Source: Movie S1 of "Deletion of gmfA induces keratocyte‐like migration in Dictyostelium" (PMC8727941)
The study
The authors knock out gmfA, the only Dictyostelium gene for glia maturation factor, a small protein related to cofilin and known from other organisms to inactivate the Arp2/3 complex, which nucleates and branches actin filaments. They compare knockout and wild-type cells in growth, division, shape, migration, adhesion and development.

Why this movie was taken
It is the wild-type reference for a matching movie of knockout cells. It shows Dictyostelium discoideum AX2 cells, unmodified, as separate single cells on a surface. The picture is a single grey panel that looks like phase contrast, with no fluorescent marker, label, clock or scale bar. There are 30 frames. The paper scores cell shape in 30-min movies, but the frame interval of this file is not stated, nor whether the cells are vegetative or starved (pre-aggregation).

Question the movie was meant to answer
What shapes do wild-type cells take while migrating, how do their shape and pseudopods behave over time, and how do the cells travel?

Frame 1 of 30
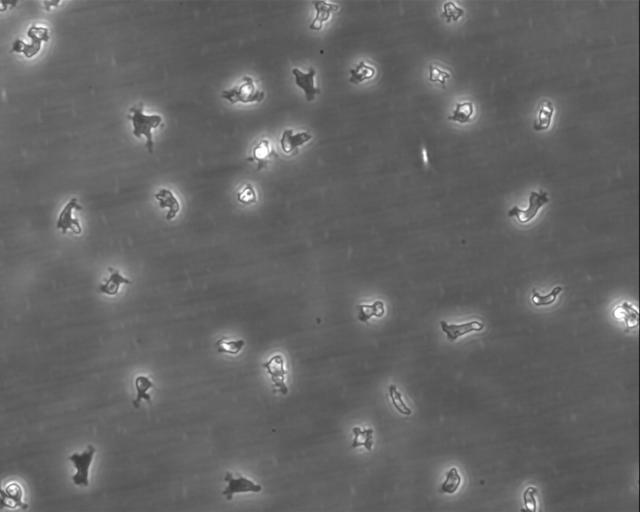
These are solitary wild-type Dictyostelium amoebae, which crawl by continually remodelling the actin cortex under the membrane. From work on this and other cells, Arp2/3 nucleates branched actin that pushes pseudopods outward, myosin II contracts the rear and flanks, and adhesion to the surface gives traction. The branched network must also be taken apart so that its subunits can be reused and old protrusions withdrawn. GMF, known elsewhere to inactivate Arp2/3, probably helps here. These cells still have gmfA, so they show how many pseudopods form, how long they last and how they steer the cell when that control is intact.

At this moment the population is varied and mostly not streamlined. Many cells carry several blunt or pointed projections facing different ways, as if several actin-rich sites were competing, while a few are elongated or curved with a simpler outline. Some cells are flattened and evenly phase-dark, so probably well spread; others have a thick, phase-bright body with thin projections at its base, so probably less spread. The cells are scattered, without streams or head-to-tail chains, which fits vegetative or early-starved cells but settles neither. One frame cannot separate growing pseudopods from retracting tails, so direction of travel remains unknown.

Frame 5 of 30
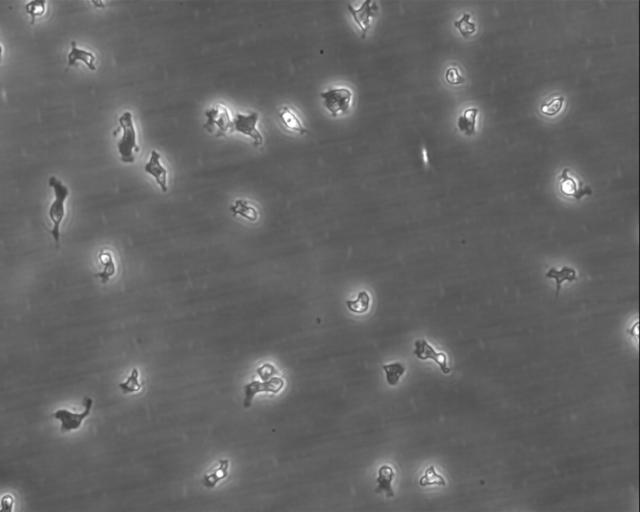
The amoebae rebuild their actin cortex faster than they travel: most have a new outline in every frame, yet over these four intervals a typical cell covers a little less than one body length and the fastest nearly two. Projections rarely keep their position or shape between frames, so branched networks are probably assembled and dismantled within one interval, with myosin II pulling back the losers. In other Dictyostelium work a pseudopod grows for only about 13 s (PMC2668753), so some may come and go unseen between frames. The spread cell at upper left fans out, then narrows into a column with little net displacement. Cells that do progress, such as one near the lower edge and another at lower left, head in opposite directions, giving no sign of a shared chemotactic cue.

The flat and thick cells noted earlier are interchangeable states. A phase-bright cell in the upper group flattens, turns dark and moves against its neighbour, while a dark cell near the bottom gathers into a bright body trailing or extending a long arm. Contacts vary. A touching pair at upper left separates, but two upper cells that were apart meet at frame 3 and now lie piled together as one compact body, probably one over the other.

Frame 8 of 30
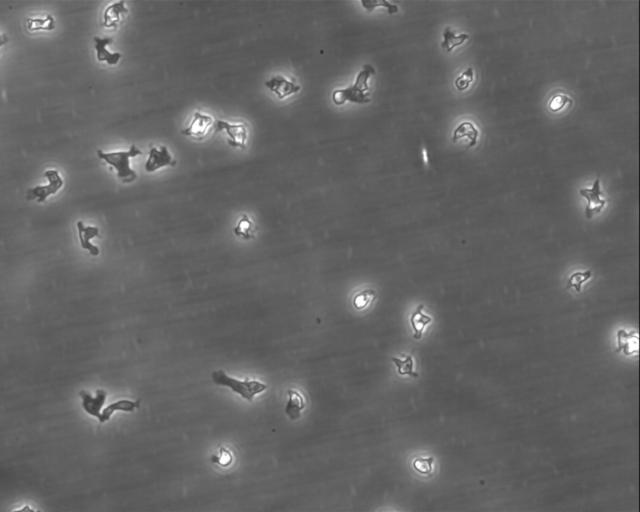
Contacts between these amoebae end quickly in some pairs and last in others. Two cells right of centre meet end to end, then part within one interval, and the upper-group pair touches through frame 7, one cell reaching out a thin arm, before a gap opens. The touching pair lower centre separates, one cell drawing out long and thin, while two at lower left stay in contact after meeting. Weak adhesion is one reading, but collisions followed by repolarisation would look the same.

The upper body formed by two neighbours shows two lobes again, first side by side, then spread at an angle. They stay together, so each cell probably keeps its own protrusions while lying on or against the other.

The column-shaped cell at upper left shortens, re-extends across its former axis and spreads into three corners, moving less than a body length. A new front has probably won while myosin II pulls in the old ends. By contrast, a cell at the lower edge moves steadily outward, so some cells keep a direction despite changing outline. Two compact, phase-bright cells stay nearly in place, probably poorly spread and with little traction.

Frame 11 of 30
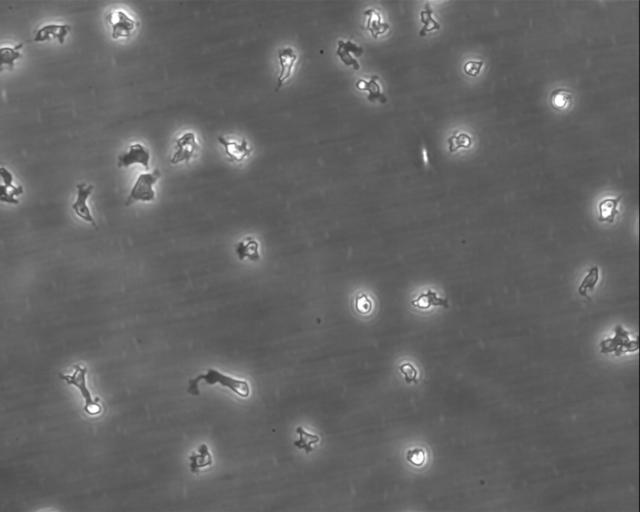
The two upper amoebae that piled together now part: the joined body stretches, its lobes pull in opposite directions, and by the current frame they lie apart. Since they arrived as separate cells, this is neighbours crawling off each other, probably by traction at opposed fronts, and not cytokinesis.

A long cell at lower centre gives the clearest polarity so far. It keeps one axis throughout while both ends shift by about a third of its length toward its dark, branching end, which is therefore the front; the smooth opposite end is probably retracted by myosin II. The front sprouts and reshapes lobes, so direction can persist while individual protrusions turn over.

Other contacts also last several intervals. The flattened upper-left pair meets, slides past and pivots before a gap opens, and the lower-left pair stays joined end to end. At the top edge, two cells come together at frame 10 and are now stacked into one rounded body. No stream forms. The compact bright cells still barely travel.

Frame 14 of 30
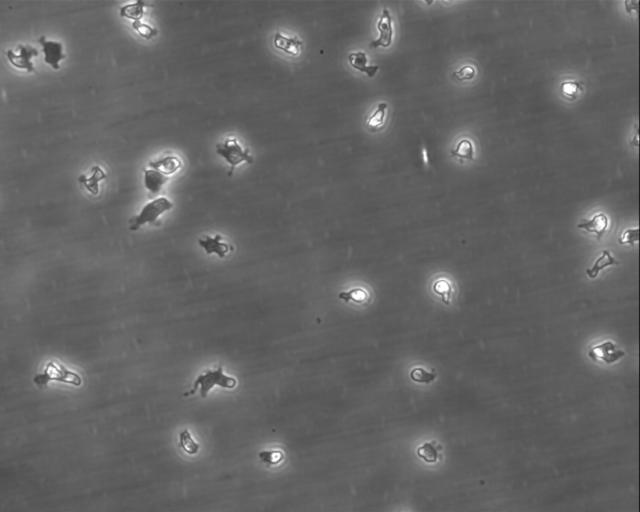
The long lower-centre cell is losing its clear polarity, so the direction noted earlier is not stable. Its rounded end keeps moving in, but the leading end gains little ground and thins to a beaded strand as new projections sprout along the shortened body. Arp2/3-driven assembly has probably shifted from the tip to the flanks while myosin II still pulls in the rear.

Compact cells can also regain activity. The one near the lower right edge of the group flattens and grows dark lobes, while another, near the centre, extends a projection that lasts at least two frames. Poor spreading is therefore a temporary state for them.

In the upper-left group, a bright cell joins the flat upper cell as the lower cell moves away and narrows. The lower-left pair shortens but travels together, so contact does not prevent movement. At the top edge, the stacked pair resolves into two touching bodies; as the two arrived separately, they are probably sliding off one another.

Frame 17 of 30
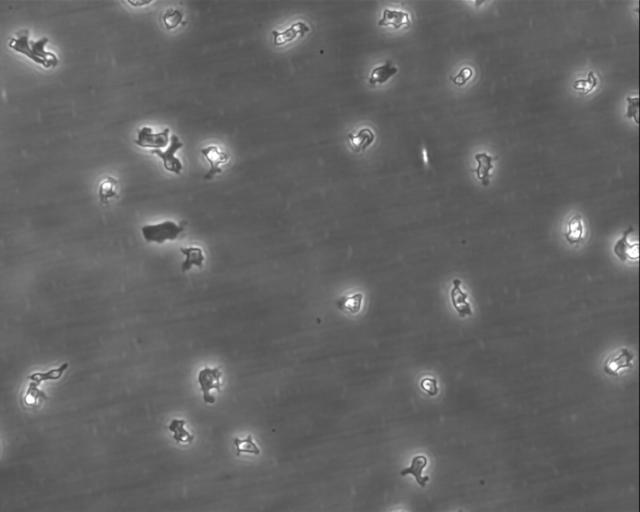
Polarity is lost and rebuilt within a few frames, and the cell body often stays put meanwhile. The long lower-centre cell pulls in its beaded strand within one interval, becomes compact and ragged, then keeps one blunt downward extension. Myosin II contraction and disassembly of its old actin network probably cleared the former front, whose site is not reused.

Bright, compact cells take both routes. The central one withdraws the projection I noted earlier, rounds up, then extends again almost in place. Two to its right elongate and darken as they spread, and both also move by more than half a body length, so better adhesion probably gives protrusions traction.

Contacts vary too. The far upper-left neighbours meet and align, and the bright and flat pair below stays joined while both reshape. The lower-left pair also keeps touching, one partner drawn thin. The two top-edge amoebae, however, move clearly apart, ending an overlap of several intervals as two separate cells again. No streams or shared direction appear.

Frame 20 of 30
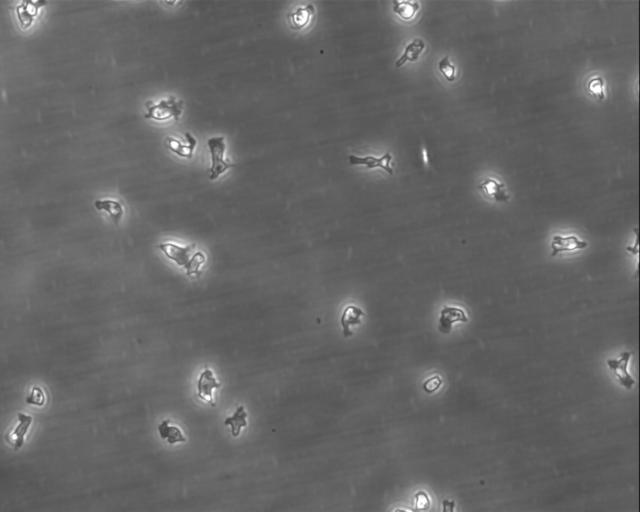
The amoebae keep switching which part of the cortex protrudes, so a cell can turn its long axis faster than it travels. The curved cell above centre draws out lengthwise, becomes ragged and oblique, then stretches crosswise into a thin strand with a forked end, all within about one body length. Successive actin sites probably win in turn, with no stable rear. By contrast, a cell in the upper right-of-centre group reforms from a star into a lobed front and narrow tail and advances toward the lobed end, so its myosin II is probably concentrated at the rear.

Spreading again reverses both ways. A bright, rounded upper-left cell flattens into a dark column in one interval, while the evenly dark cell below it thickens and touches its neighbour. The three-armed lower cell withdraws its arms and rounds up.

The upper-left and lower-left pairs that stayed joined now separate, so these longer contacts are also reversible, with no sign of aggregation.

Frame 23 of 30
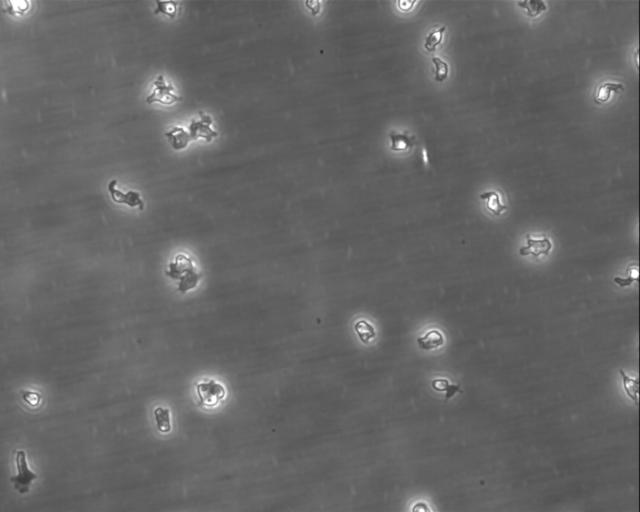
Polarity now holds for several frames in some amoebae. The stretched cell above centre moves about a body length toward its forked end while the opposite strand shortens, persists as a narrow tail and disappears into the compact body. This qualifies my earlier "no stable rear": it kept one briefly, probably withdrawn by myosin II. The far lower-left cell flattens and moves away from its former partner, ending with a ragged, lobed leading end and a smooth rear, as expected if branched actin assembly stays mostly at one end.

A long-compact cell right of centre finally sends out a broad, thin lobe, though its body scarcely moves; protrusion may not yet have gained traction.

Contacts re-form too. In the lower group, one amoeba approaches another until the two are one tight cluster, probably by overlap; phase contrast cannot exclude fusion or engulfment. The upper-left pair touches again, and the pair below stays closely apposed. These local encounters still form no stream.

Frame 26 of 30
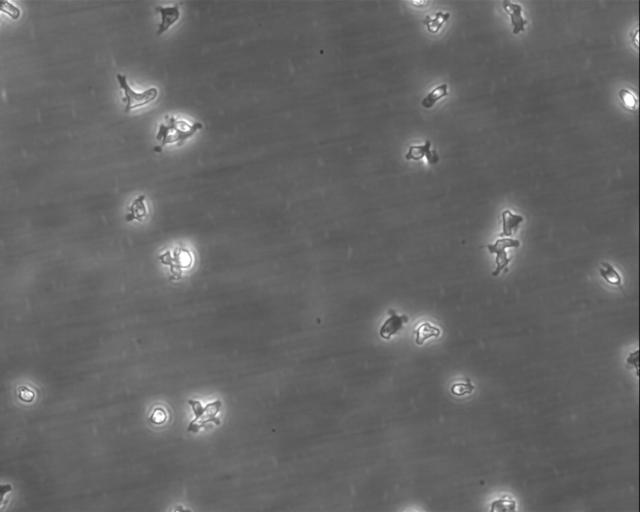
Several amoebae change course around encounters, though nothing here shows that contact is the cause. In the right-of-centre pair, the lower cell shifts toward its neighbour before they touch, while the upper one sends a narrow projection to it. After they meet at frame 25, the upper cell flattens into a triangle, and the lower swings its long axis from crosswise to lengthwise, so its winning actin sites have probably moved.

A cell at the right edge advances slowly inward and now trails a hair-thin thread from its opposite end. This is probably a retraction fibre, held by remaining adhesions as myosin II pulls in the rear. The far lower-left cell keeps leaving its former partner but veers sideways.

The lower cluster opens into crossed, elongated bodies, favouring overlap over the fusion or engulfment I left open. The upper-left pair overlaps tightly, and below it one partner becomes a bright sphere beside a ragged, flat neighbour. Meanwhile, two upper neighbours move apart in opposite directions, so encounters still build no stream.

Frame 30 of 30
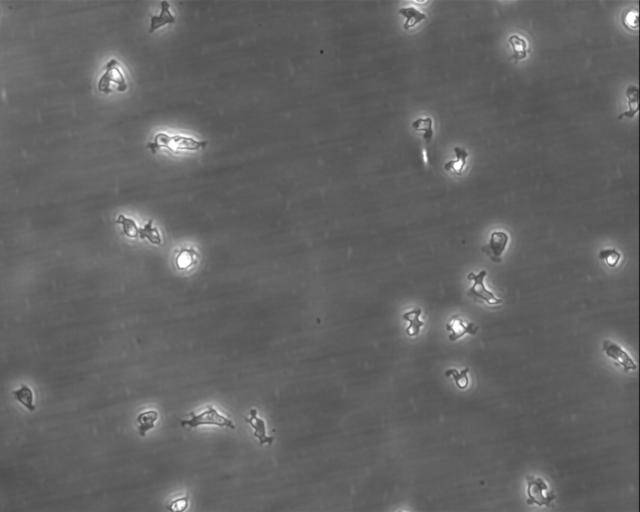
The amoebae complete several of the transitions left open, again resetting shape faster than they travel. At the right edge, the cell's hair-thin thread thickens into a tail and is gone one interval later, when the body is compact; it then sprouts a dark lobe on the side opposite the lost tail. This fits a retraction fibre that detached and was pulled in by myosin II, with front assembly probably resuming afterwards.

Encounters also resolve. The crossed lower cells slide apart into two whole amoebae, which supports overlap rather than fusion. The right-of-centre pair separates, the lower cell repeatedly reorienting as it moves off. The ragged cell leaves the bright sphere and meets its upper-left neighbour. The sphere stays put without cleaving, so mitotic rounding or poor adhesion both remain possible. The tight upper-left pair draws out lengthwise but does not separate.

To the end, these wild-type cells show several short-lived protrusions, brief polarity, and neither a shared direction nor streams.

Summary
Wild-type Dictyostelium amoebae crawl by building branched actin at competing cortical sites and clearing old protrusions. From other work, Arp2/3 drives assembly, myosin II contracts the rear and adhesion supplies traction; none is labelled here. Times are frame numbers because the interval is unknown.

In frame 1 the cells are scattered and mostly many-pointed. By frame 5 most outlines have changed, while a typical cell has moved a little less than one body length. Some cells become polarised: a long lower-centre cell keeps its axis to frame 11, loses its polarity by frame 14 and is compact by 17. Others reorient almost in place (17–20), and a few then hold a front and tail for several frames (20–23). Cells also switch between flat, phase-dark and thick, phase-bright states. Contacts range from one interval to many frames; overlapped pairs form and come apart again (3–11, 10–16, 22–29). A retraction fibre-like thread at the right edge (26) is gone by 30. No stream forms.

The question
Wild-type cells are mostly irregular, with several blunt or pointed projections (frames 1, 8, 30); elongated, curved, triangular and compact shapes are transient. Outlines change almost as fast as sampling can show: successive outlines of one cell, aligned on their centres, overlap by about 0.5, against 0.4 for unrelated cells. Some fronts and tails still last several frames (8–11, 20–23). Cells travel individually, about a quarter of a body length per interval. Direction outlasts shape: it is fairly well kept from one interval to the next (mean cosine about 0.55) and mostly lost after about six (0.16). Directions across the field are nearly random, so there is no visible common cue.

Speed, protrusion lifetime and persistence in real units need a time interval and scale. Developmental state is also unresolved, though the absence of streams fits vegetative or early-starved cells. This movie alone cannot show what gmfA contributes. In the matched knockout movie most cells are broader, evenly dark and smoother-edged, successive outlines overlap more (about 0.7) and paths are straighter. One movie of each cannot establish the cause, and equal frame intervals are assumed.

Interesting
1. Spreading is reversible: compact, bright cells become flat and dark, and the reverse (frames 5, 14, 17, 20). Traction may limit travel more than protrusion does, since some compact cells extend projections without advancing (17, 23), and the brightest third of cells move slightly less per interval than the darkest third. The switching is clear; the adhesion explanation is only moderately likely. Interference reflection microscopy with traction-force imaging would test it.

2. Contacts may redirect cells. Neighbours meet, reorient and part (8, 26–30), while one pair travels in contact (11–14). This could reflect weak adhesion, contact-induced repolarisation or chance; my confidence is low. Tail-following after collision is known in a chemotaxis-deficient Dictyostelium mutant (PMC7213982), but no lasting files form here. Compare turning angles of touching and isolated cells, with an Arp2/3 or F-actin reporter and controlled starvation times.

3. No division is shown. Two bodies that split in two (8–11, 13–16) had each formed when separate neighbours met (frames 3 and 10), so overlap can mimic cytokinesis when only a few frames are seen. An upper-left pair already joined in frame 1 and apart by 3 has an unseen origin. A bright sphere persists without cleaving (26–30), from mitotic rounding or poor adhesion. Histone and myosin II reporters with longer imaging would distinguish these.

